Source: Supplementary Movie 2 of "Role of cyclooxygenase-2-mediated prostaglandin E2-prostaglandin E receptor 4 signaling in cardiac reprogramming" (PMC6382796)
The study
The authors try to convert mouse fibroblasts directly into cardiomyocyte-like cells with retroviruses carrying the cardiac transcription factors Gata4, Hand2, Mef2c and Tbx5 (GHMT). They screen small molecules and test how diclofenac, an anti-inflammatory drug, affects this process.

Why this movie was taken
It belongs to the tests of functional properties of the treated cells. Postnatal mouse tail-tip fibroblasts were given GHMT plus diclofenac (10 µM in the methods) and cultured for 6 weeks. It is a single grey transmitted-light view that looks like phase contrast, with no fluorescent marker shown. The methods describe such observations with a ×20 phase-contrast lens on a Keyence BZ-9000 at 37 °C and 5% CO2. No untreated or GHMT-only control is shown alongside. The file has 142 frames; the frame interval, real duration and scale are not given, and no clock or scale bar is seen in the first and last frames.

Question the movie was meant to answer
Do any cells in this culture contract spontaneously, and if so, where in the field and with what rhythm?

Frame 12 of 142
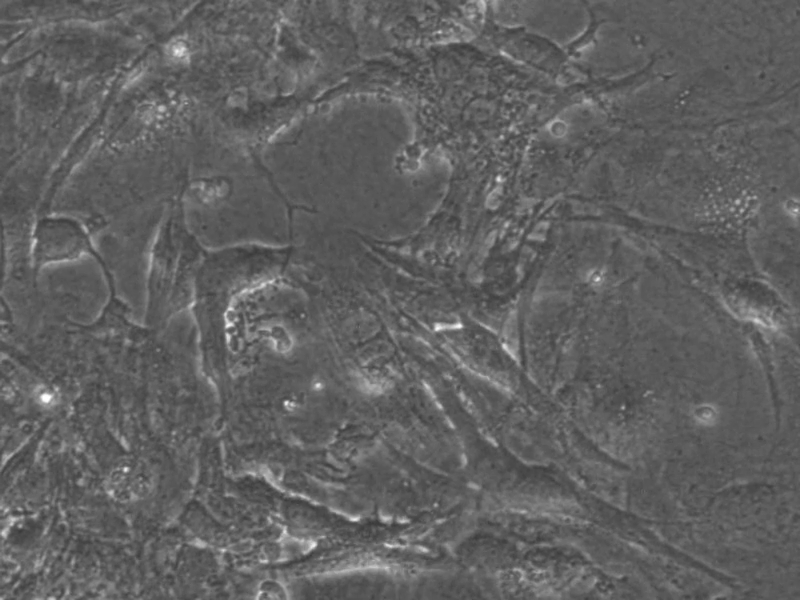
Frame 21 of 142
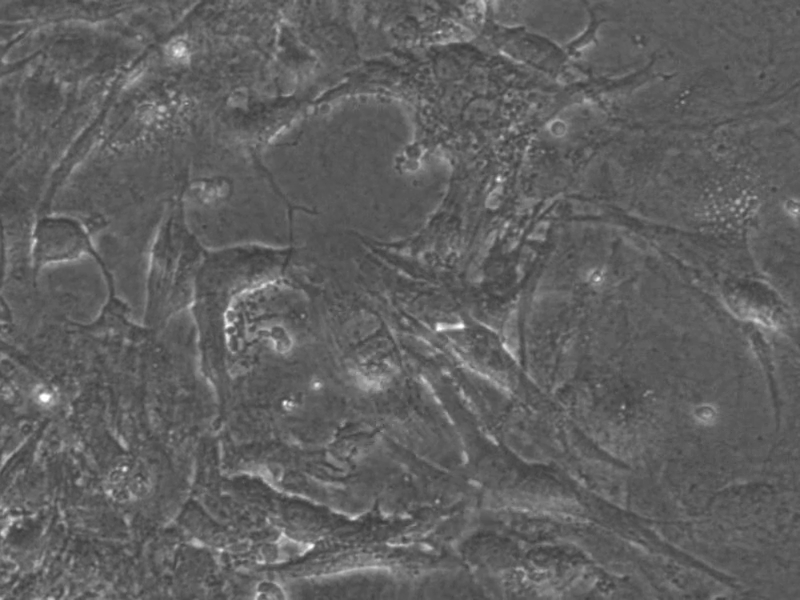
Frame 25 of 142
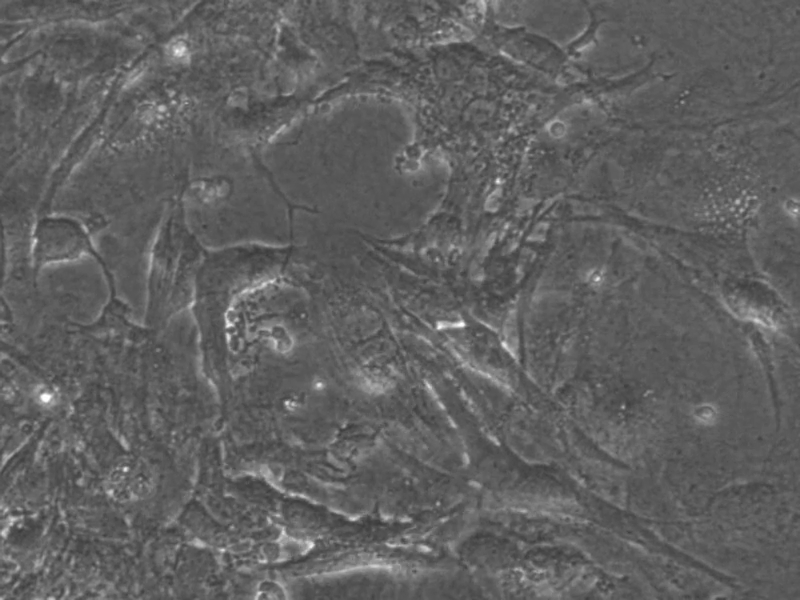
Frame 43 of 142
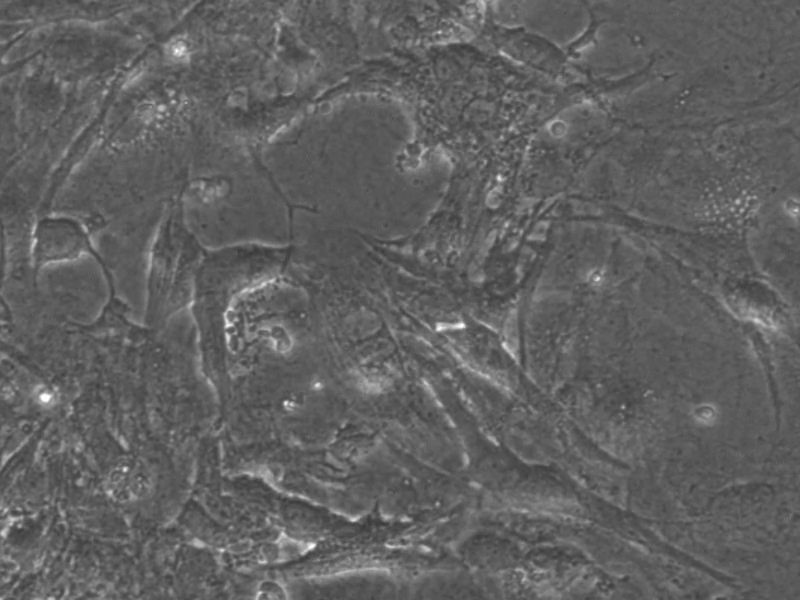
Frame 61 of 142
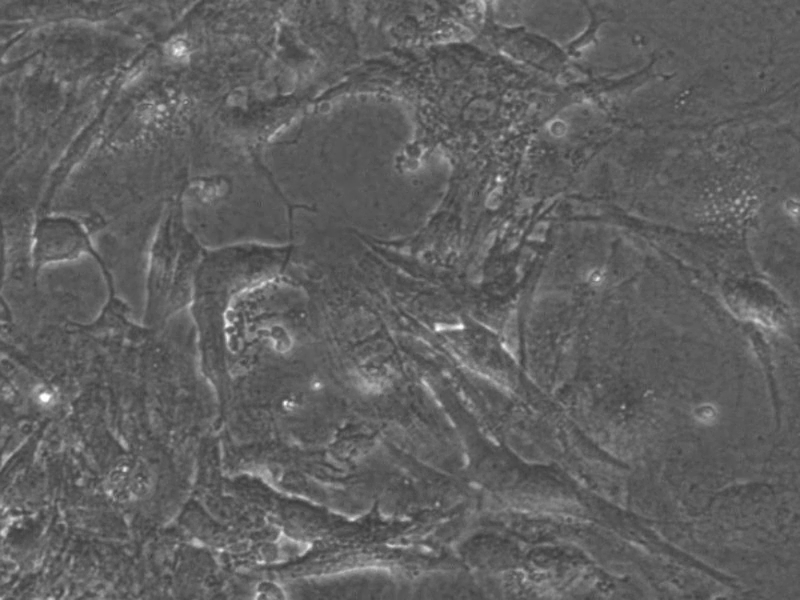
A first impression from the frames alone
The strip may follow the streaked cell's faster beat with skipped beats and a lengthening lag, which would qualify the 'no shared beat' conclusion. Frames (peak times from the notes, about ±1 frame): the streaked cell peaks near 10, 17, 25, 34, 41, 48, 56, 63, 72, 81, 88, 99, 108, 114, 121, 130 and 139. Each strip beat falls 0 to 5 frames after one of these. The first six strip beats (12, 27, 41, 49, 65, 81) lag by 0 to 2 frames. The later ones (93, 102, the faint 112, 126, 135) lag by about 3 to 5. The strip follows some streaked beats one for one and otherwise skips one, so its intervals are mostly near 8 to 9 or near 14 to 16, with one of 24. Established knowledge: weakly coupled pacemaking heart cells can show 2:1 following, lengthening delay and dropped beats. Inference: the strip may be an intermittently driven follower, or both may share an unseen driver. The pattern was found after the fact among several cell pairs. With an 8-frame reference cycle a 0 to 5 window is wide, so chance is not excluded.

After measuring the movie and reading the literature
Two beating cells: apparent following may be chance
In a dish of reprogrammed heart-like cells, one strip beats more slowly than a faster neighbour, and although 8 of its 10 clear beats came shortly after one of the neighbour's, this timing is not convincingly better than chance, while the strip kept much closer time with a region on its other side.

What would settle this cannot be run here: silencing the streaked cell, blocking gap junctions, or recording longer. Only timing was tested, in one pair of units, with ten clear strip beats, in one movie.

The beats are real. I measured shortening between the two ends of a striated strip low in the field and of a granular, streaked region at the top of a fibre bundle. Both are far above the noise of a still patch, lie in separate places, and keep the same beat counts for 36 of 36 choices of measuring boxes. The first reader's times hold to about a frame, except the faint strip beat, which is at 115.5 rather than 112.

Does the strip follow the streaked cell? Eight of ten strip beats come 1.6 to 4.7 frames after a streaked beat, and two come marginally before. The spread covers about half of the 8.1-frame cycle. Shuffling intervals gives similar concentration in 15 to 31% of trials; onset times and pulse correlation do no better. Some tests do favour following: the smallest arc with the faint bump (p 0.025 to 0.05), the reader's own window (0.02 to 0.03) and a trace correlation (0.03 to 0.04). Corrected for the pairs compared, the arc gives p = 0.13 and phase concentration 0.42. The lengthening lag is borderline (p 0.06, leaving out the bump). It is one step from about 1.5 to 4 frames, interrupted by a lag of 1.3 at 115.5, and does not grow before each skipped beat.

The same test does find shared timing: ten of ten strip beats have a peak in the region to the left within 2.2 frames (R 0.92, p < 0.001). At 115.5 that region moves 1.3 to 1.5 pixels while the tissue between it and the strip hardly moves, so in that one event it is not being dragged by the strip. Which of them leads, and by what mechanism, is untested.

The null has limits: power is 74% for one-frame jitter but 22% for 1.5 frames. I put real coupling of the streaked cell and strip at about one in six.

The paper counts beating cells, uses differing frequency to separate them, and plots no pair timing. The other movie shows one cell. Intermittent synchrony between loosely linked heart cells is known from primary cultures (PMC3123623) and partial entrainment from mechanical pacing (PMC5797104). Only the reprogrammed cell type would be new. The evidence does not overturn 'no shared beat' for this pair, nor does it prove independence.

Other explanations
1. Weak, intermittent following of the streaked cell (the proposed reading). For: the borderline results above. Against: main phase tests and both corrected tests fail; the lag steps up once rather than growing before each skip and resetting, and the bump breaks the late run. About 17%.
2. The strip shares its beat with, and may be led by, the region at its left (x 170-240, y 450-500). Shown: a left peak within 2.2 frames of 10 of 10 strip beats, leading in 6, equal in 1, trailing by 0.6 or less in 3. At 115.5, 1 of 1 event where the strip barely shortens, the left region moves 1.3-1.5 px while tissue just right of it at x 260-300 moves 0.2 and the strip's left end 0.05 or reversed. So that movement is not drag by the strip. Not shown: that the left region drives the strip; in the 10 full beats its movement may be partly passive. Shared timing about 90%; left-to-strip drive about 35%. This rival does not exclude the best explanation.
3. Unseen driver common to the streaked cell and the strip: untested; about 5%.
4. Mechanical crosstalk making the pattern: strains are relative and the event maps separate, but sub-frame bias of peaks is possible; about 3%.

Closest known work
Nearest, PMC3123623 (passages opened): two cardiomyocytes joined through a fibroblast synchronise, lose and regain synchrony. Same: loosely linked beating cells, intermittent agreement. Differs: primary cells in microchambers, electrical delays of milliseconds.
PMC517946 (passages opened): two rat myocytes go from independent beating to one following the other after about 90 min; full, not partial, following.
PMC5797104 (passages opened): theory of mechanically driven myocytes with an intermittently entrained 'bursting' state; imposed regular driver.
PMC5684290, PMC8178324 (search openings only): the more stable rather than the faster cell sets the shared rhythm (first), and synchronised clusters do not simply follow faster firing (second).
Left as new: only that the cells are directly reprogrammed, and only if coupling were proved. No search hit described this in iCMs, on limited searching.

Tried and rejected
Spatial ICA (traces usable, maps displayed blank). Dominant-period tile map, dominated by strip drag. Time-shift phase test, p 0.51 but uninformative with a near-regular reference; whole-beat 'maximum lag' test, p about 0.7, spoiled by the two slightly early beats. Other partners for the strip: mid (375,375) and right (500,350) units, R 0.22, p > 0.5; a region at (450,450), R 0.71, p 0.006-0.02, in the strip's drag zone; a second left patch (left2), R 0.93. The streaked cell read in the (450,450) cycle gave p 0.02, R only 0.23, uncorrected. Wenckebach-type delay: rejected because the lag does not grow and reset around skips.

